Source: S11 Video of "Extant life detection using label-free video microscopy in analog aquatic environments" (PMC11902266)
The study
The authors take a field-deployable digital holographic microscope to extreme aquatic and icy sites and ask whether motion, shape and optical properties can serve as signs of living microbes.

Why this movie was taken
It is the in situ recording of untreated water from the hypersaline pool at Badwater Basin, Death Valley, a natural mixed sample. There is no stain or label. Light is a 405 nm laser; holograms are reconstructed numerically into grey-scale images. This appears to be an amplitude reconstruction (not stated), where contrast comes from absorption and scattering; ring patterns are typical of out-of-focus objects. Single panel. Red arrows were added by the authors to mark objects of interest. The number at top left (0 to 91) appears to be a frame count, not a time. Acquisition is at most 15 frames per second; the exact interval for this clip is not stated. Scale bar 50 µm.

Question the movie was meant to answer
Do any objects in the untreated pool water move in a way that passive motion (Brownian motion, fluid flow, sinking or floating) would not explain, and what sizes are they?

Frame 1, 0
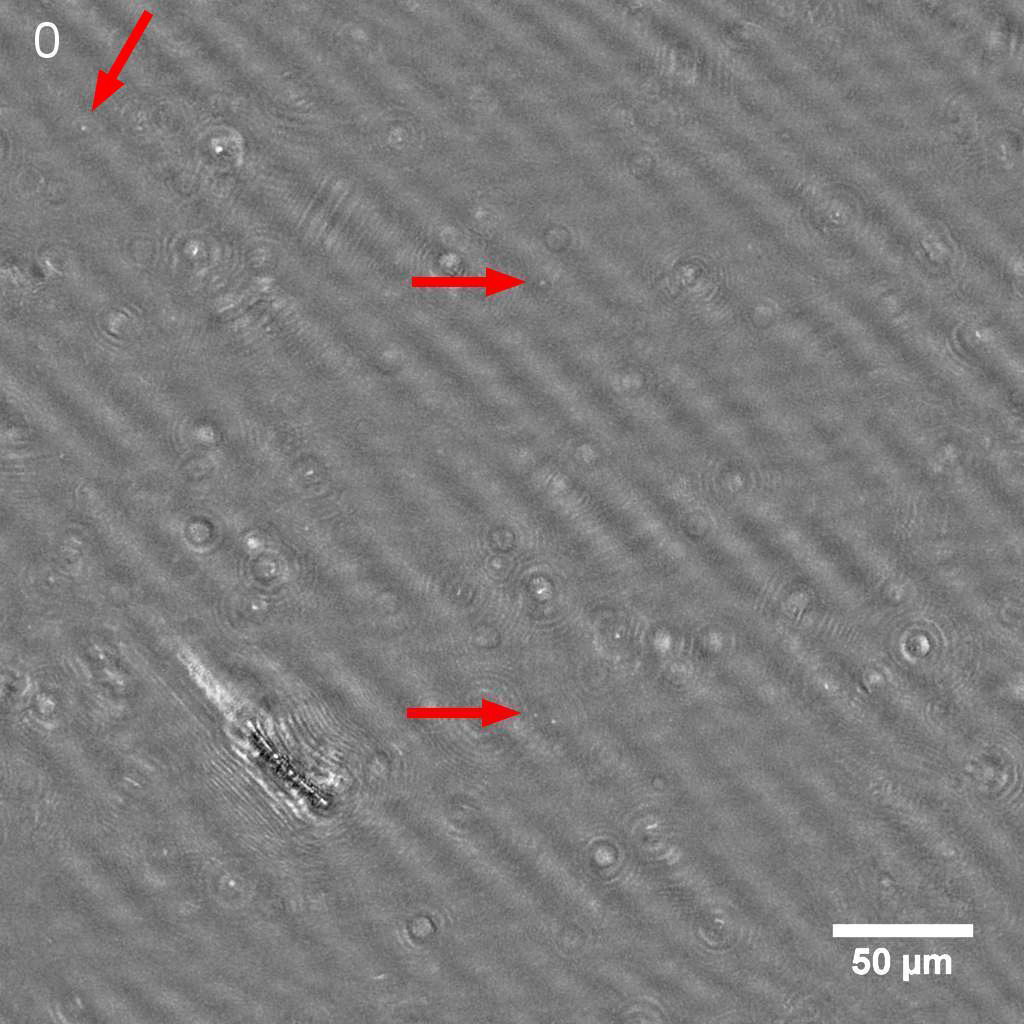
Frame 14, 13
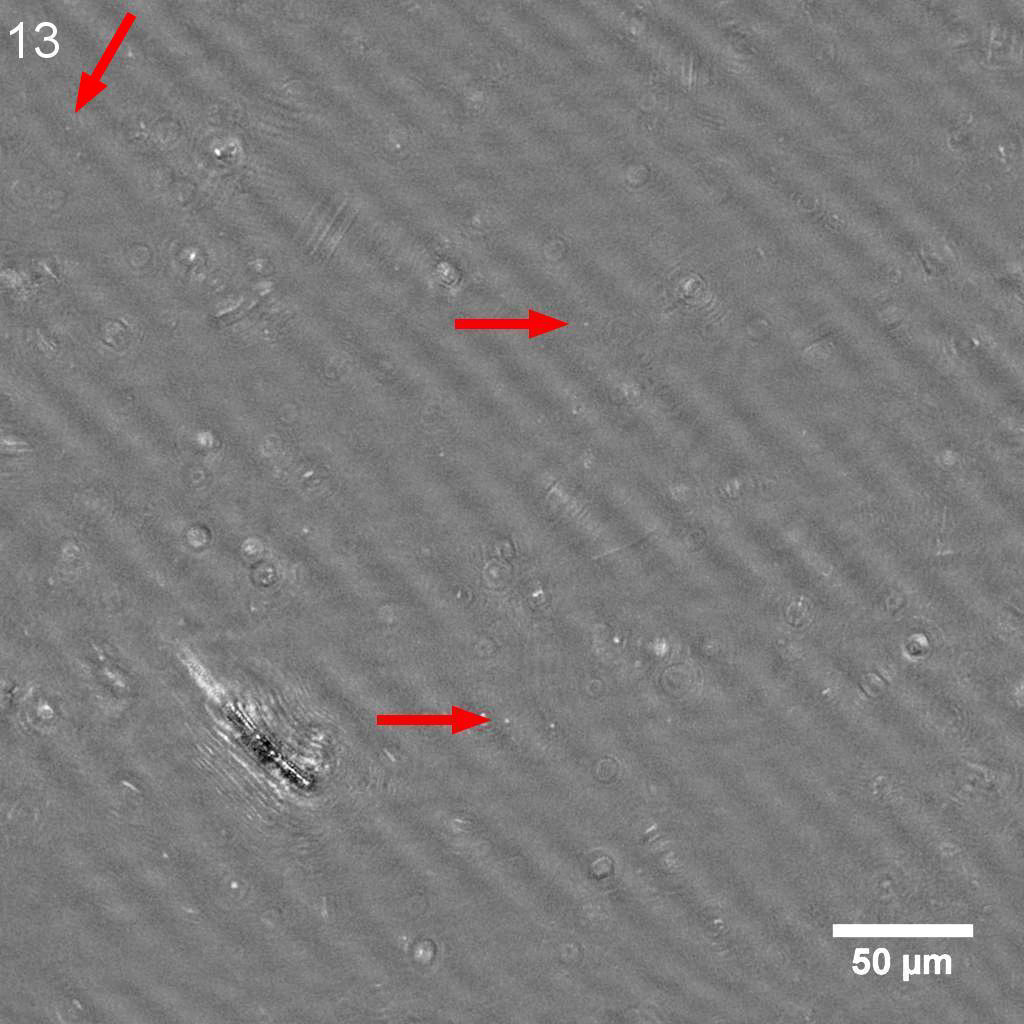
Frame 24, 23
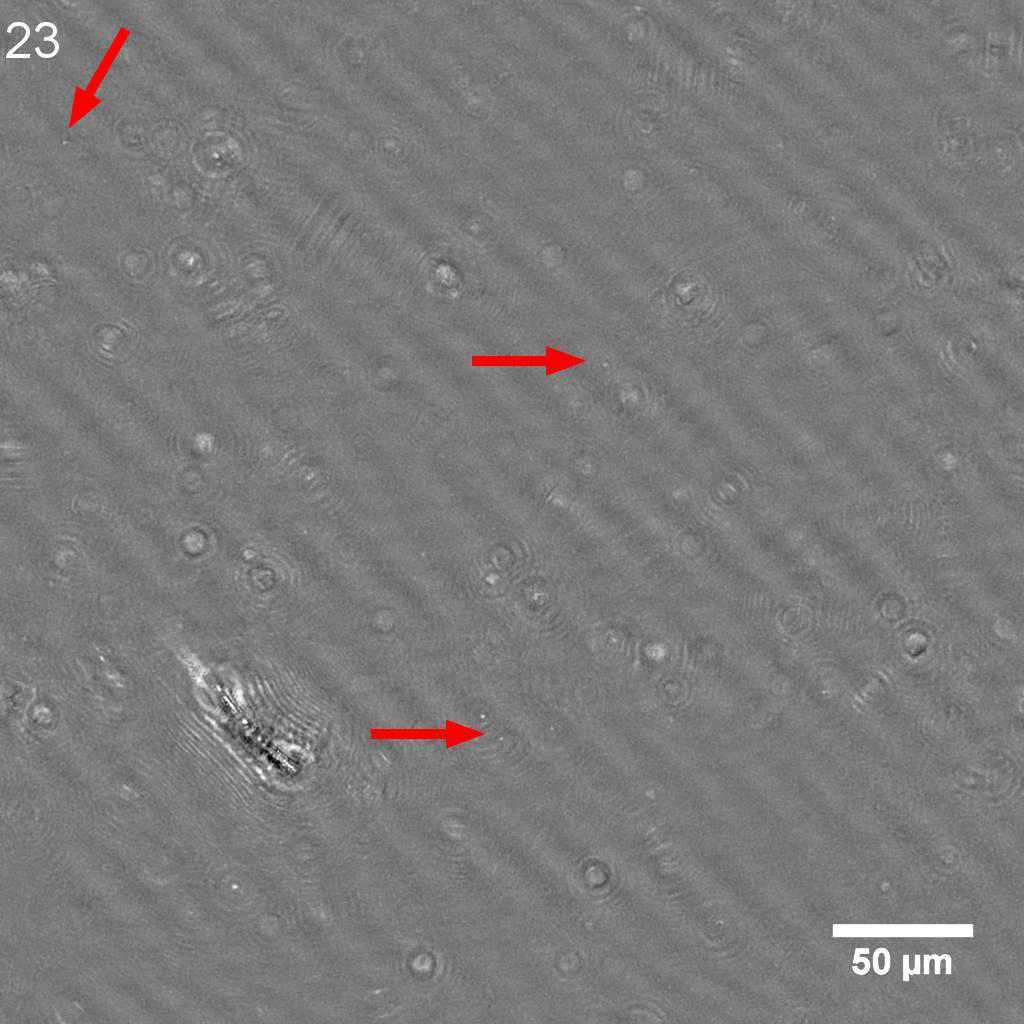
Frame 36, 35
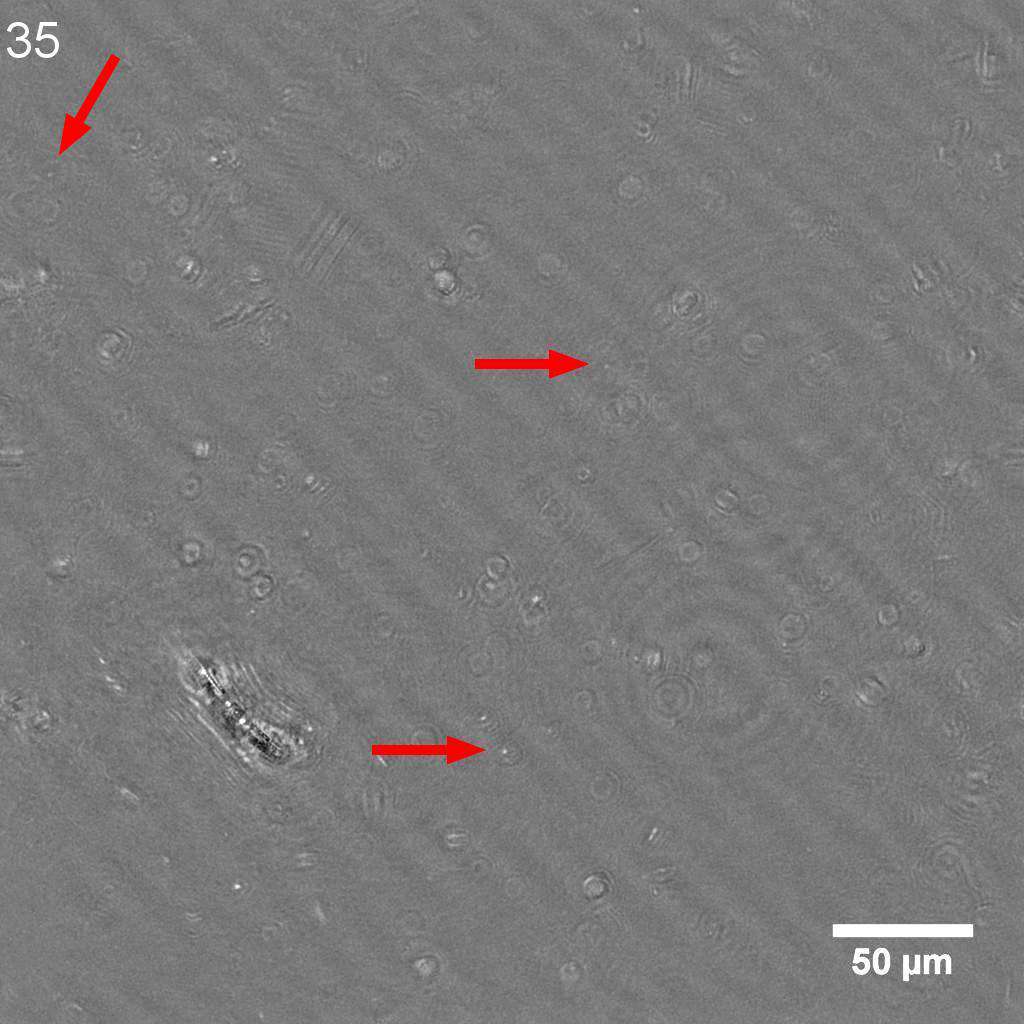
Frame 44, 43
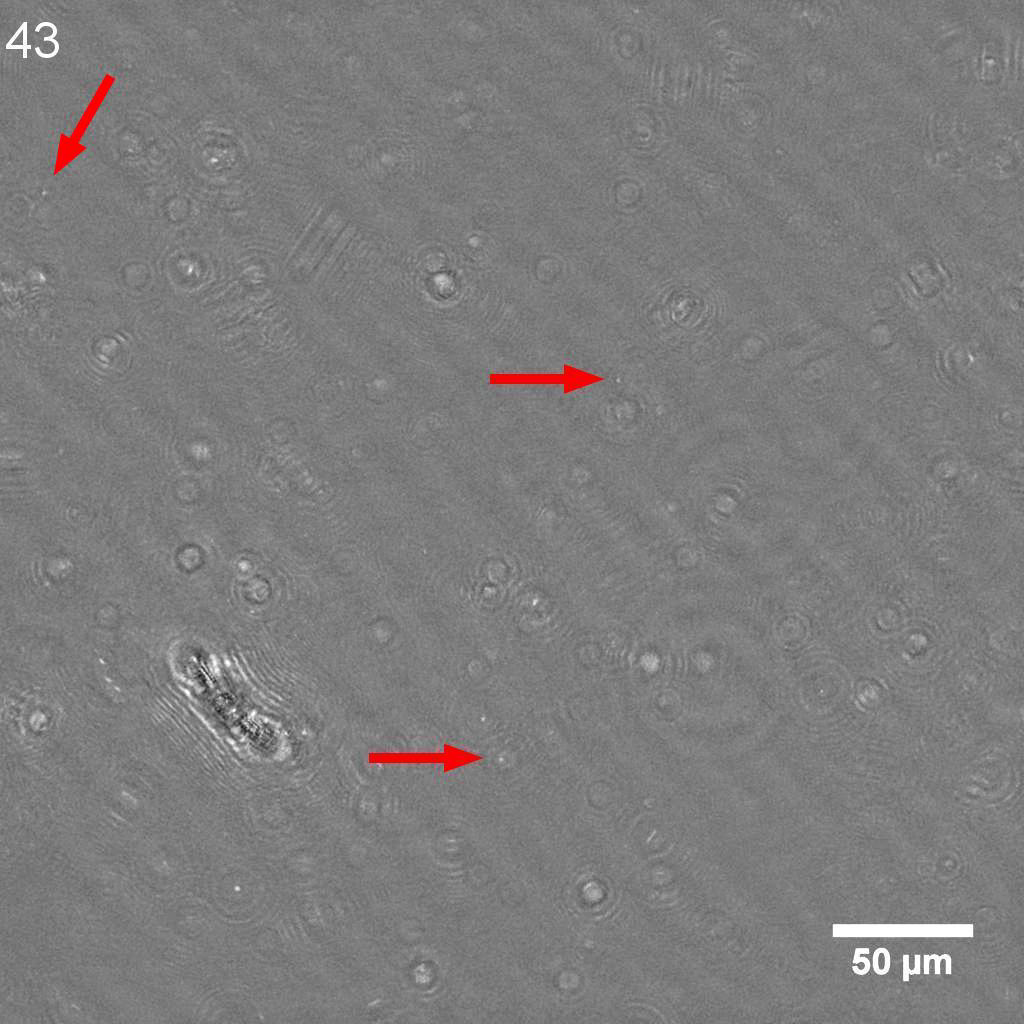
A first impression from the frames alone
The largest self-moving candidate is an unmarked body that travels along its own long axis without pausing or reversing. The body advances roughly 60 µm along its axis at a nearly constant 0.7 µm per count, with front and rear keeping pace, while neighbouring particles drift a different way. It keeps going through the focus changes near counts 34 and 51. In established low-Reynolds-number physics, a slender rod that sinks or floats passively can slip only up to about 20 degrees from gravity. If the particle drift is sinking, motion about 45 degrees from the drift and exactly along the axis is hard to explain by buoyancy. If the drift is a current, floating is not excluded. A gliding diatom or a swimming protist is a guess. Steady translation without the stops and reversals of the small swimmers suggests a different propulsion mechanism.

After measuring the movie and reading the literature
A gliding cell the authors already reported
A roughly 50 µm elongated cell in Death Valley pool water slides steadily along its own length against the drift of nearby particles; the video's legend already counts one large motile microbe, which must be this body, and it most likely is a gliding diatom like the one pictured in the paper.

The clip's one large elongated body slides toward the upper left throughout. Its centroid moves 62 µm at about 0.68 µm per count, and front, middle and rear patches agree at 58-60 µm. Its heading, 48.9 degrees, matches its long axis, 47.7-48.0 degrees even with a segmentation that does not favour that direction. No step between distinct images goes backward (0 of 69). With a forward-backward check, 0 of 48 background patches move up or up-left, while 6 of 6 accepted patches on the body do. The movement is therefore neither Brownian nor the general drift.

Several details fail. The body moves at about 120 degrees to the drift, not 45, so it travels partly against it. The bright tail stays fixed while the body passes and vanishes when the background is restored. It is a negative imprint of the kind median subtraction leaves, although this clip alone does not have a perfectly flat median. The blurred body is about 50 µm long. Speed varies between 0.64 and 0.82 µm/count across quarters, and only 70 of 92 images are distinct, so fine steadiness cannot be judged.

What is seen is active motion of one body. Mechanism and identity are untested: depth, attachment, gravity, fluorescence and a killed control are all missing. The best explanation, at about 75%, is a raphid diatom gliding on a chamber wall. At 15 frames per second it would move at about 10 µm/s. Cultured benthic diatoms glide below 20 µm/s with bodies aligned to straight tracks, so a run of about six seconds without reversal is ordinary. A slowly swimming protist remains possible. Buoyancy is unlikely but not closed: the instrument rested on its side in Death Valley, so gravity may lie in the image, in an unrecorded direction.

None of the four other movies opened clearly repeats it. A faint elongated object in S12 shows no clear travel, the bodies in the S6 control barely shift, S5 has none, and an S9 filament advances but also swings.

The paper already reports the finding. The S11 legend counts '1 large microbe' with spontaneous motility, and Fig 7A shows a gliding Badwater diatom, though no text says it is this cell. What remains is one cell's track and a processing artefact explained: a correction, not a discovery.

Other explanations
- Protist swimming slowly and straight: about 16%. For: steady translation; attachment untested. Against: no visible appendage, no sideways slip in the lab frame; the apparent tail is a processing ghost.
- Gliding filament or other surface-moving large microbe: about 4%. Not excluded by the resolution; the body is stout.
- Passive sinking or floating rod: about 3%. S6 Fig H shows the instrument in Death Valley resting on its side, so gravity may lie in the image plane and the drift may be sinking; that is not stated for this clip. A buoyant rod would then slip about 60 degrees from vertical, beyond the classical limit of about 20 degrees (established theory; search a check found no relevant paper). With gravity along the body axis it would not be excluded.
- Local current at the body's depth: about 2%. 0 of 48 tracked patches move with it, but depths are unknown.
- Stage drift or display artefact: under 1% for the motion. The bright tail IS an artefact.

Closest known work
- PMC11902266 (source, opened): same clip; reports the large motile microbe and a gliding Badwater diatom. No kinematics for it.
- PMC11962607 (opened; nearest outside paper): five benthic diatom species glide at <20 µm/s with near-perfect body alignment, some at very stable speed between reversals; all spend most time gliding, often 55-75%. Same behaviour, but cultured, identified cells. What is left as new: only the track and alignment of one unidentified cell, and the ghost explanation of its tail.
- PMC8401815 (opened): passive motion and buoyancy in holographic microscopy; bears on the buoyancy rival.
- PMC11420354, PMC13056149 (abstracts only): gliding in Craspedostauros.

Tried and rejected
- Local-variance segmentation included the ghost and gave changing lengths.
- Kymograph edge thresholds failed in several frames.
- Frame-by-frame template underestimated speed.
- Flat temporal median over exactly this clip: not found.
- Repeated images meaning missing time: weak, 1.92 against 2.35 px per step.
- Particle drift as clock: no clear gain (R2 0.995 and 0.998 against 0.992 and 0.999 for count).
- Corridor bias of the axis: tested, absent.
- Separate Death Valley study not found.

